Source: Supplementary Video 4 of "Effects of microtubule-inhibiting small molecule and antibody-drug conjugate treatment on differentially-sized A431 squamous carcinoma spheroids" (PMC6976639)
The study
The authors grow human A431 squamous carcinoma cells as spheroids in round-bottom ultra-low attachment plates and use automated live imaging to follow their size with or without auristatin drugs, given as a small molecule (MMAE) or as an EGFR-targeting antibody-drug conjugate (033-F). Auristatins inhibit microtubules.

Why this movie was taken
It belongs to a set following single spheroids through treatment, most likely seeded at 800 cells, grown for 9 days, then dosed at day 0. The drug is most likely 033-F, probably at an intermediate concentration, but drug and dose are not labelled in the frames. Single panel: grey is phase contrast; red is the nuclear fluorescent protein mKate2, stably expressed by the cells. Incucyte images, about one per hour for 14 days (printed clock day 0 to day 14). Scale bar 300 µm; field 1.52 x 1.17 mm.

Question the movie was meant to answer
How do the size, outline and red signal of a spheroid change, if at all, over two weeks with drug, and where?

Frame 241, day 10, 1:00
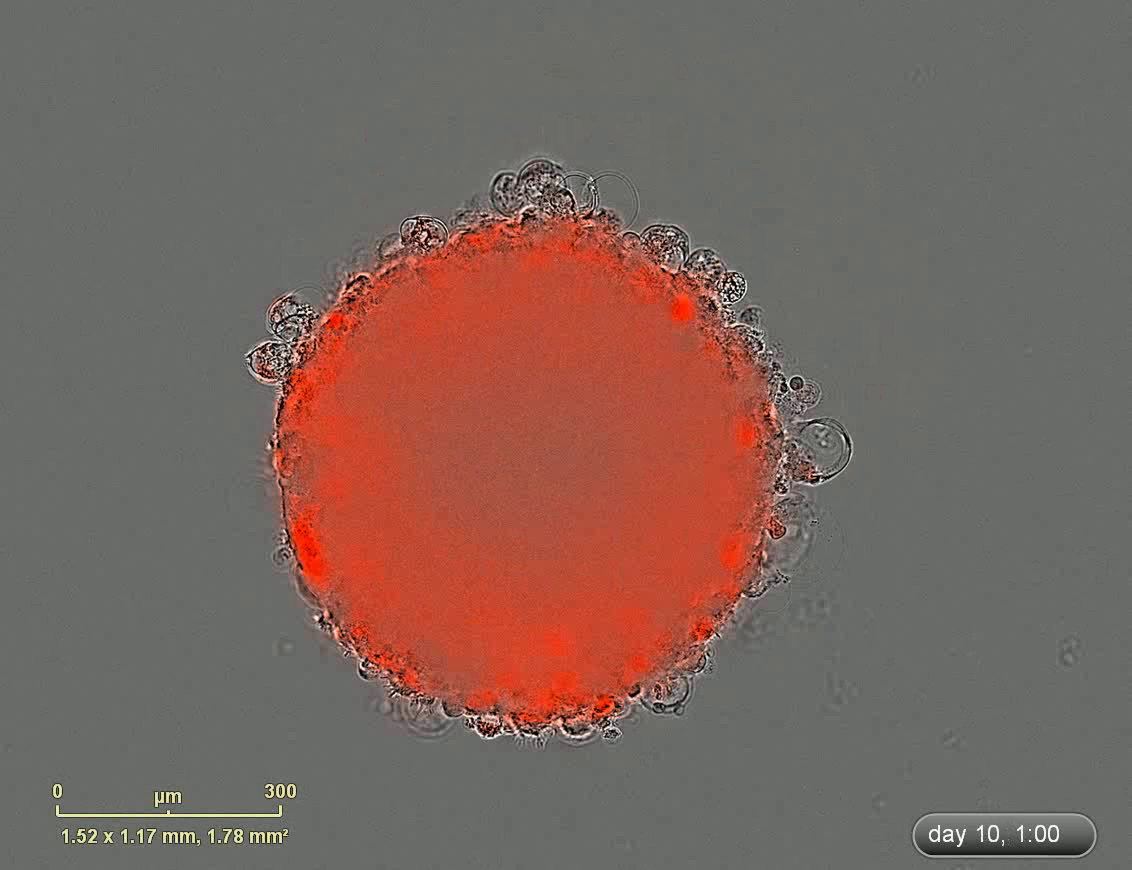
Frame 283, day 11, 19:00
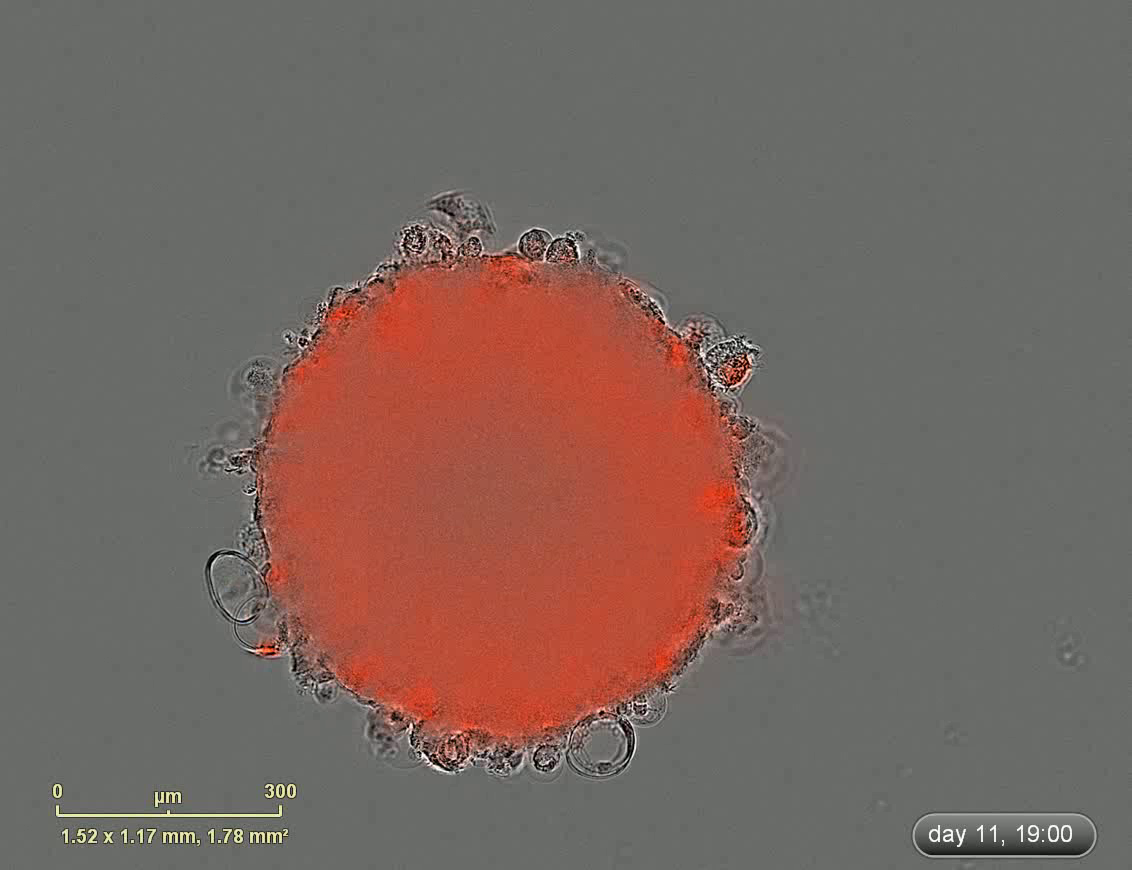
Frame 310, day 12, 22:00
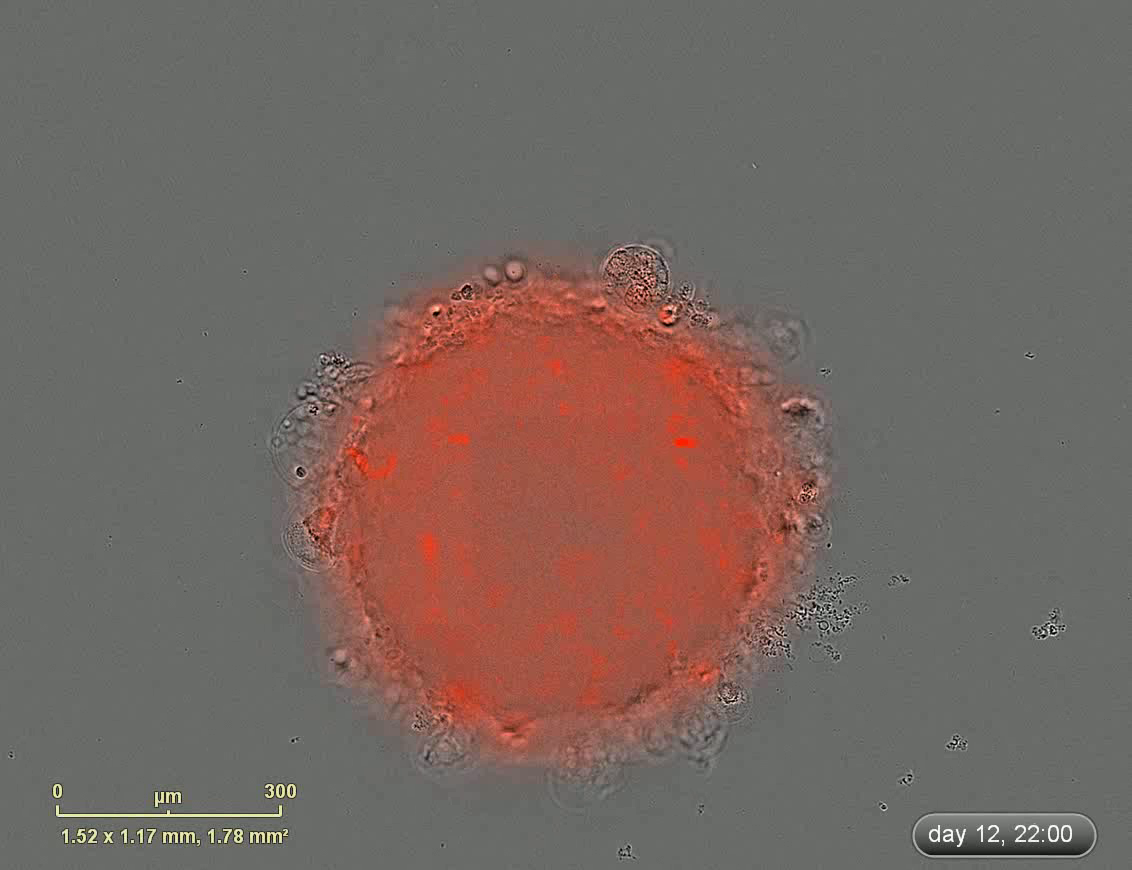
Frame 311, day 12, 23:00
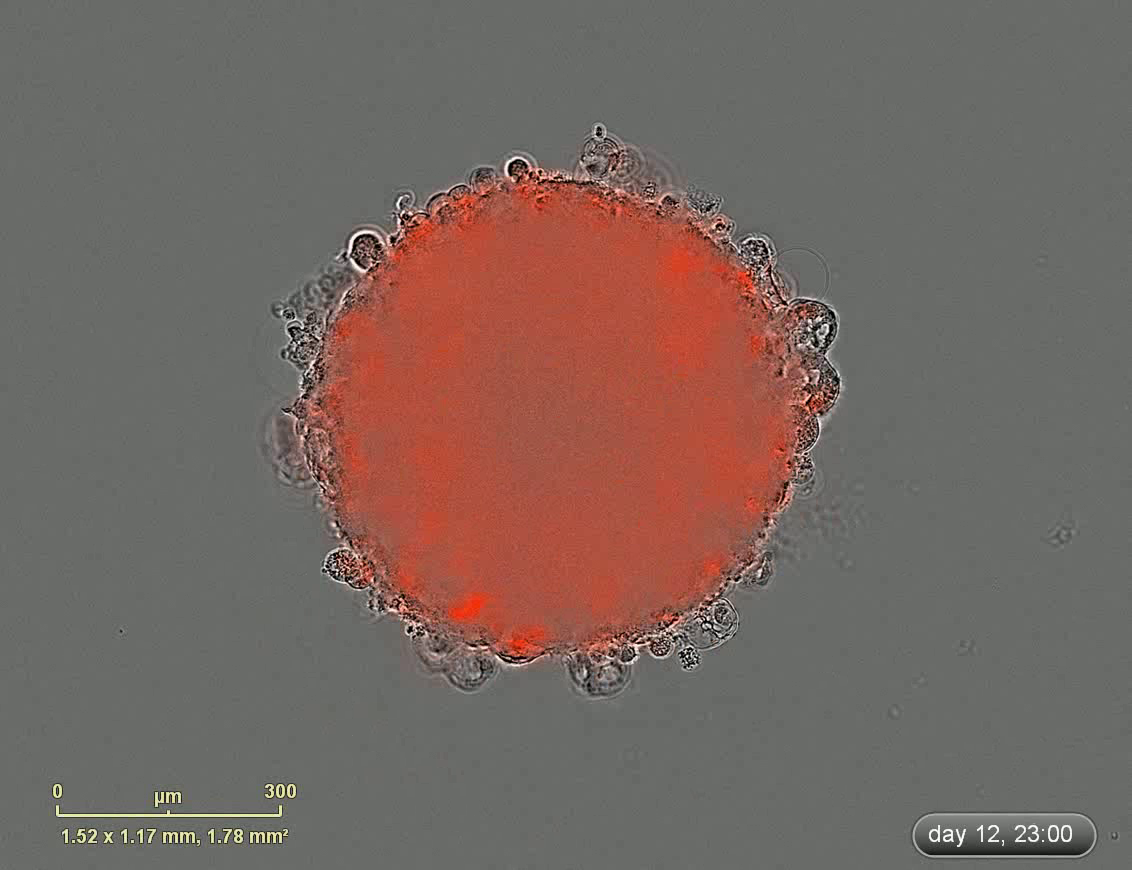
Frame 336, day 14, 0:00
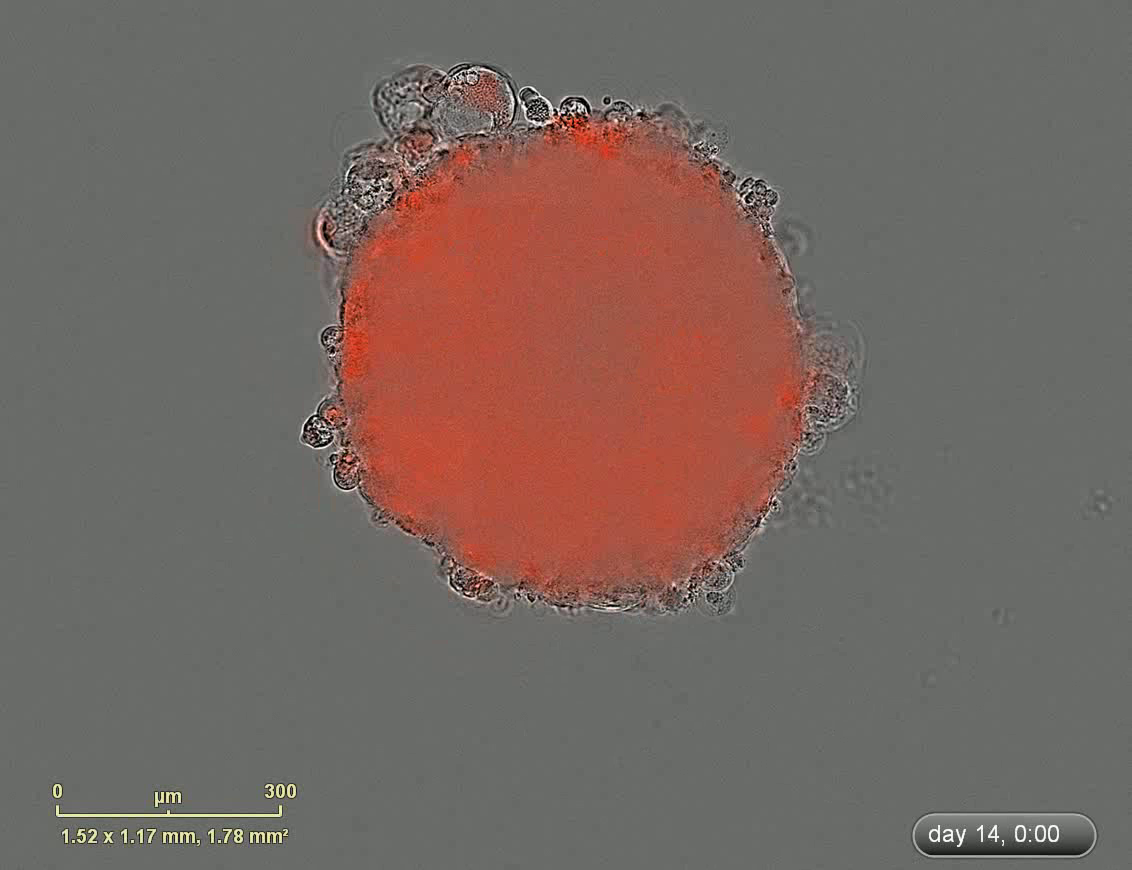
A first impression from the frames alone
Signet-ring-like rim cells: a clear vacuole with mKate2 pushed to one side or into a crescent. Seen: several late rim bodies hold a large clear compartment beside granular material, and some carry mKate2 as an eccentric patch or thin crescent. At day 12, 0:00 one is stacked on another vacuolated body. Known: a crescent nucleus beside a large vacuole is typical of cell-in-cell structures (entosis), and also arises in methuosis-like vacuolisation. Inference: part of the rim damage may be engulfment of neighbours or macropinocytic vacuolation, not only mitotic arrest followed by apoptosis. A ruptured giant nucleus with displaced reporter remains possible.

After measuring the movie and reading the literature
Drug-treated rim cells swell, some with displaced marker
On one tumour spheroid given a middle dose of a microtubule-blocking drug, some surface cells swelled into bodies with clear compartments; in two of the four bodies examined closely the red nuclear marker was clearly pushed to one side, and no swallowed red cell was seen inside any of the four.

What is untested comes first: no permeability dye, membrane label, DNA stain, tracer, inhibitor or depth series exists, so the cause of these shapes cannot be decided from this movie.

What is seen: the spheroid is probably the 1 nM 033-F example of Figure 3A, the dose at which volume holds steady. Its rim fills with swollen bodies. I examined four closely. All have a clear compartment by eye; in two of four mKate2 is clearly one-sided. At day 12, 0:00 red chroma is 23 in the crescent, 2 in the granular centre and 0 in the blister; in the late upper-pole body it is 26-31 in the patch and -0.3 to 6 in the clear part. In the late body the patch turns between cap and face-on view over successive hours. The other two are weaker: one is an empty balloon with a red spot on a neighbour, and the day 12, 9:00 example barely shows displaced red. Colour coding is coarse, so thin crescents should not be read literally. Clear blisters already appear by day 2.5.

Engulfment: no entry event and no red inner cell was seen in any of the four, but two contain small round inclusions, and a dead inner cell could be red-negative. One of four appears to go from granular and red, to blistered, to a pale balloon. I therefore favour ballooning of damaged cells, at about 60%, with internal vacuolation next.

Dose: protrusion area rises from 16 to about 41,000 µm² by f289, then falls in later, less sharp frames; sharp sampled frames at 32 pM stay at or below about 1,100. This contrast is suggestive only. The measure misfires on defocus and debris, including above 10,000 µm² in an untreated movie, and focus differs between movies. A few vacuolated bodies up to about 55 µm, nearly without red, also occur at 32 pM. There is one spheroid per dose.

Literature: A431 cells form entotic structures with crescent nuclei, lost under nocodazole (PMC5624876), whereas taxol and nocodazole promote mitotic entosis in 16HBE (PMC5505699). The first makes entosis less likely here without excluding it.

Source paper: Figure 3A displays the bubbly rim; Figure 4 and Supplementary Figures 2 and 6 show peripheral roughening or death at low magnification. I found no description of the morphology. What remains new is a small, unreplicated morphological note. Two-colour mixed spheroids with a membrane marker and an impermeant DNA dye would decide.

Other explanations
Methuosis, macropinocytic or other internal vacuolation: about 18%. For: multi-lobed vacuoles in A f289 and C f299. Against: external blisters in A and B. No tracer.
Entosis/cell-in-cell: about 9%. For: crescent nucleus beside a vacuole is the published A431 sign (PMC5624876); inclusions in 2 of 4 bodies (C f296-297; late body f333-334); nocodazole and taxol raise mitotic entosis in 16HBE (PMC5505699). Against: no entry event, no red inner cell in 4 bodies (C inclusion Cr 1.3), and nocodazole removed entotic A431 cells by 24 h. That used a different drug in monolayer, with full microtubule disassembly; a low auristatin-ADC dose may differ. A dead, red-negative inner cell is not excluded.
Ruptured giant nucleus or leaked reporter: about 7%. For: diffuse red in A f292. Against: sharply sided patch in the late body f331-334.
Overlap of separate cells, rotation, focus or chroma compression: about 6% as the whole story; it plausibly explains B's red spot and weakens C.

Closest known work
Nearest opened: PMC5624876 (passages): A431 entosis, crescent outer nucleus beside an entotic vacuole, 1.5-2% of cells. Same line and similar look; differs in monolayer, proven inner cells, and loss under nocodazole.
PMC5505699 (opened, passages): taxol, nocodazole and STLC promote cell-in-cell formation in 16HBE, taxol in MCF7. Drug class shared; engulfment shown there, not here.
Not opened, search abstracts only: PMC7339229 (blebbing from microtubule depolymerisers in endothelium), PMC11322923 (oncosis with swelling and blebbing in breast cancer lines), PMC9944300 (giant vacuoles as inverse blebs).
Left as new: only an undescribed appearance, red marker displaced beside a clear compartment in 2 closely examined rim bodies of one auristatin-ADC-treated A431 spheroid. Ten searches found no description of it, which is a limited search.

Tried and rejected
Against or failed: (1) luma SD to show empty vacuoles failed; clear zones are not as smooth as medium. (2) C's displaced red was not confirmed. (3) Protrusion measure gives false positives: untreated MOESM2 f73 and f91 gave 10,452 and 12,166 µm² from defocus and loose debris; MOESM3 f91 gave 30,409 at focus score 6; 32 pM f289-325 gave 7,689-9,601 at focus score 4-5; main f145 and f181 exceed a million. (4) Focus scores are higher in the main movie (about 24-40) than in the 32 pM movie (about 10-20), so the dose contrast is partly confounded by focus and rim texture. (5) Vacuolated bodies at 32 pM count against dose specificity. (6) Back-tracking the late body (f315-329) gave no readable origin. (7) Frame 337 nearly repeats 336, not counted. No automated or blinded count of signet-ring bodies was made.

